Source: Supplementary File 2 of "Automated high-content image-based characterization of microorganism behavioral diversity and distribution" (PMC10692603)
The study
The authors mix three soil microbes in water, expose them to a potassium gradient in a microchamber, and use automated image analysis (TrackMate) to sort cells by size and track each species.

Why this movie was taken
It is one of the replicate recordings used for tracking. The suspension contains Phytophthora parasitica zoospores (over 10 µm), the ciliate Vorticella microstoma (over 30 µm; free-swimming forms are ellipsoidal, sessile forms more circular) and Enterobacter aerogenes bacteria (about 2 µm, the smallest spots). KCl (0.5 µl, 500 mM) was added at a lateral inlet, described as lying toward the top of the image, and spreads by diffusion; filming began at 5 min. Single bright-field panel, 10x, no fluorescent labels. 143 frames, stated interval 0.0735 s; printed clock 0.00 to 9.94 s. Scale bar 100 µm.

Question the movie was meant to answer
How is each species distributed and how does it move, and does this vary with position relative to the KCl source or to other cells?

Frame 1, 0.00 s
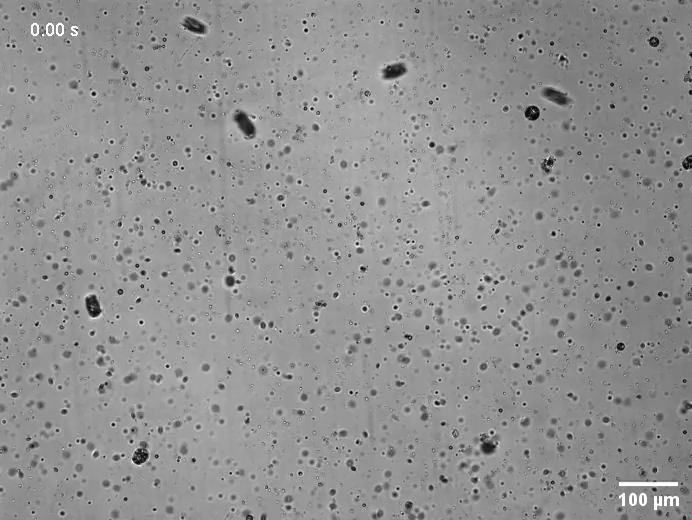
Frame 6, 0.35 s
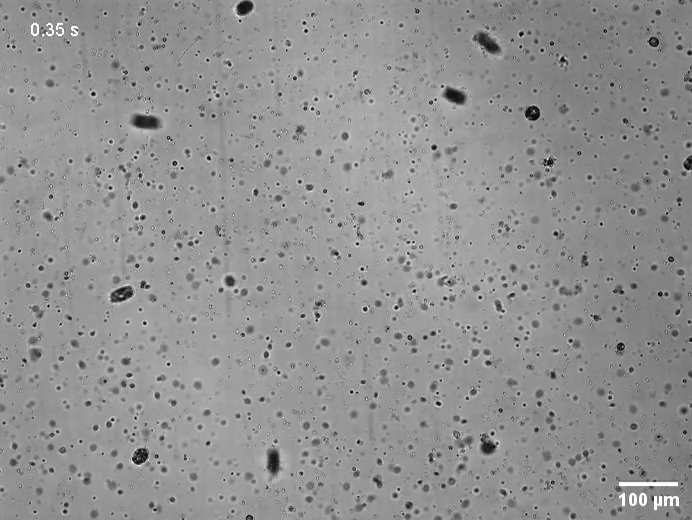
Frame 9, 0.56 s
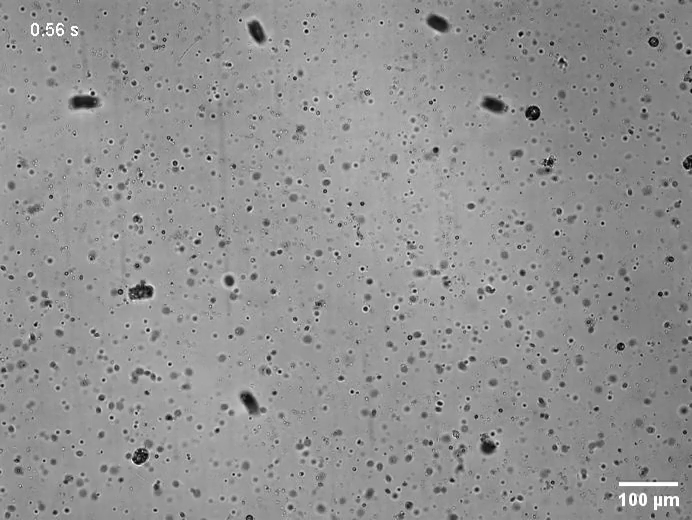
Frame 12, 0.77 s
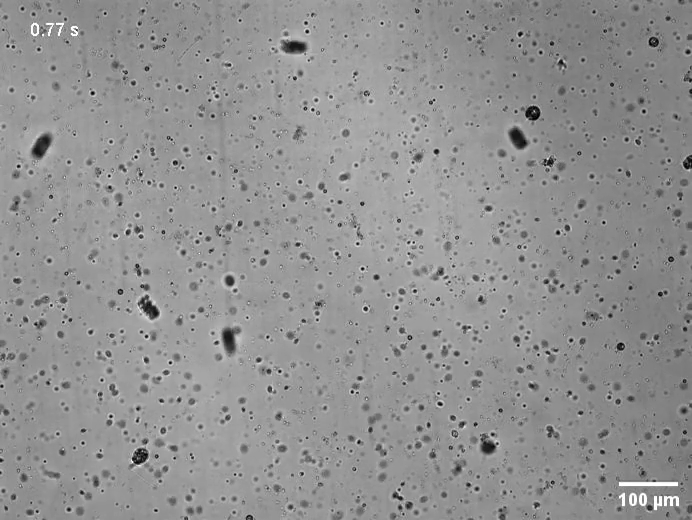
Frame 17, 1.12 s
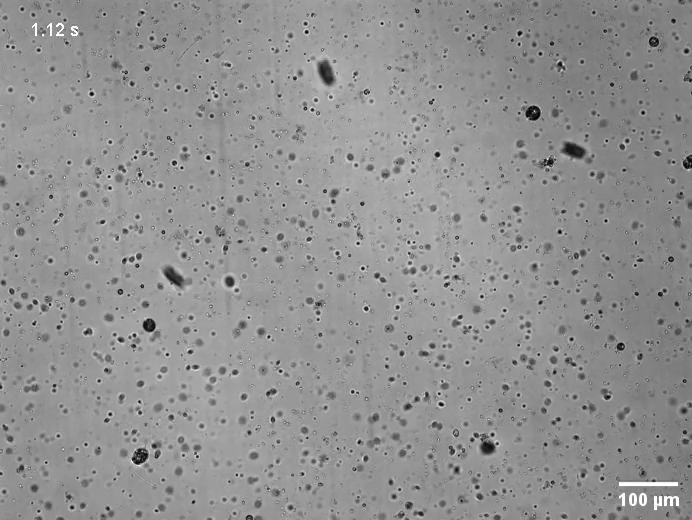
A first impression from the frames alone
Swimming zoospores leave a nearly empty zone with a stable edge, while ciliates cross it. Tracked zoospore-sized swimmers average about 1 per frame in the sixth of the field nearest the source, 12 in the next sixth, and 40–55 in each of the others. The edge barely moves in ten seconds. Vorticella cross the same strip at their usual speed, so it is not a physical barrier to swimmers in general. Known negative chemotaxis of P. parasitica to K+ fits. The steep fall over roughly one sixth of the field could instead reflect a threshold, loss of motility, or a change in chamber depth. The ciliates' indifference makes this a species-specific filter within one mixed community.

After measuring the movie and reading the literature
Zoospores turn back from the potassium side
Zoospores swimming toward a potassium source mostly turn back at an invisible edge that a larger ciliate swims straight across; the source paper already plots the empty zone, and no potassium-free control shows that potassium is the cause.

No movie here lacks KCl, so these films cannot show that potassium causes the gap. They can show what zoospores do at its edge.

The observation is confirmed. Swimmers per frame, from the KCl side downward, are 1.7, 13, 45, 56, 60 and 52. Six of 2,320 swimmer tracks in three movies go more than 100 µm past the edge. The edge appears in 3 of 3 replicates, at different distances and tilts. Vorticella tracks cross it 24 times, no slower inside the gap, though they are somewhat under-represented there in one replicate. A wall is therefore unlikely. 'Stable' is weaker than it sounds: shifts over ten seconds are about 25 µm, comparable to error, so an advancing front cannot be excluded.

The reader left open repulsion or loss of motility. I followed 236 approaches to the edge: 98 turned back, 1 went through, none was scored as a stop, 40 were still inside or left view, and 97 were lost. At a sham line in the bulk, 177 of 364 went through and 32 turned back. Near the edge, 175 of 201 tracks seen in both headings turned more when heading toward the source; far away it was 55 of 114. Swimmers also slow from about 130 to 70-90 µm/s. The edge is thus held mainly by turning back while filmed.

Three results go against a pure repulsion reading. More tracks are lost at the edge (41% against 23%), which could hide stops or cells leaving focus. Swim-then-stop tracks are commoner there (7 of 228 against 14 of 1,563, p=0.012); by eye about four are tracking swaps and three plausible stops. One replicate has more stationary spots in the gap. Some immobilisation is likely, as the authors say, and what emptied the zone in the five minutes before filming is unseen.

The finding is in the source paper. Fig. 1f and the graphical abstract plot the gap from this very movie, Fig. 1g the ciliates, and Fig. 4a-b near and far speeds; the text names negative chemotaxis and encystment. Fig. 2 pools speeds without position; the supplement holds only a bacteria control. A review by the same group cites avoidance of K+ above 1-4 mM.

What is left as possibly new is small: counts of turning back and its dependence on heading, unlike the klinokinesis described for glutamate. The 2019 primary paper could not be opened. A KCl-free inlet, sodium and osmotic controls, and a K+ map would test the cause.

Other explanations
1. Loss of motility/encystment as the main cause during filming (about 12%): some stopping is likely real (about 3 plausible cases; 7/228 by tracker), but 98 turn-backs outnumber it, crossings balance (46/48, 62/66, 63/71), and static dark-spot density is not consistently higher in the gap (3.44/3.25, 3.72/3.08, 2.34/2.43 per 10^4 µm2; the small excess in main and mmc3 mixes species). Encystment in the 5 min before filming, which the paper reports, cannot be excluded as a contributor to the gap.
2. Slowing or tumbling set by concentration alone, without sense of direction (5-10%): against, heading-dependent turning in 175/201 tracks and falling density where cells slow.
3. Chamber depth or wall (<3%): 24 ciliate crossings, spots throughout the gap, and edges at different tilt and distance in the 3 movies. A vertically restricted route was not measured.
4. Cells leaving the focal plane (about 10% as a substantial part): 41% lost tracks at the edge would fit it; the 98 in-plane turn-backs would not.
5. Salt, chloride or osmolarity as the cue instead of K+ (about 15%): not separable here.
6. Bulk flow (<3%): drift of non-swimming spots at most about 2 µm/s.

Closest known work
PMC10692603 (opened, nearest): same movies, same gap and same ciliate indifference; left as new is only the edge behaviour (turn-back counts, heading dependence).
PMC7718214 (opened): review saying P. parasitica zoospores move to where K+ is below 1-4 mM, citing Galiana 2019; same avoidance, no single-cell edge analysis in the passages read.
PMC6731506 (Galiana 2019): tried, not readable; may already contain the edge turning.
PMC7409359 (opened): K+ gradient gives negative chemotaxis then bioconvection and aggregation.
PMC9068220 (opened): cites K+ slowing zoospores and causing immediate direction changes and circling; no spatial edge.
PMC11554144 (opened): Phytophthora zoospores raise tumbling in glutamate, an attractant; klinokinesis, opposite outcome, other species.
PMC12223298 (opened): proteome of sensing; only cites K+ guidance.

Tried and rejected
Withdrawn from the first version: 'stopping is not detected'. That test kept only tracks with high median speed and so could miss cells that stop for long; without the filter there are 7/228 swim-then-stop tracks at the edge, about 3 plausible by eye. Front motion over 10 s: inconclusive. Pile-up at the edge: none; density rises to a plateau about 100 µm inside. Mean velocity away from the source: only a few µm/s and of mixed sign, so no mass evacuation. Main-movie edge fit at right: dropped. Turnarounds were also found in the bulk, hence the sham line.

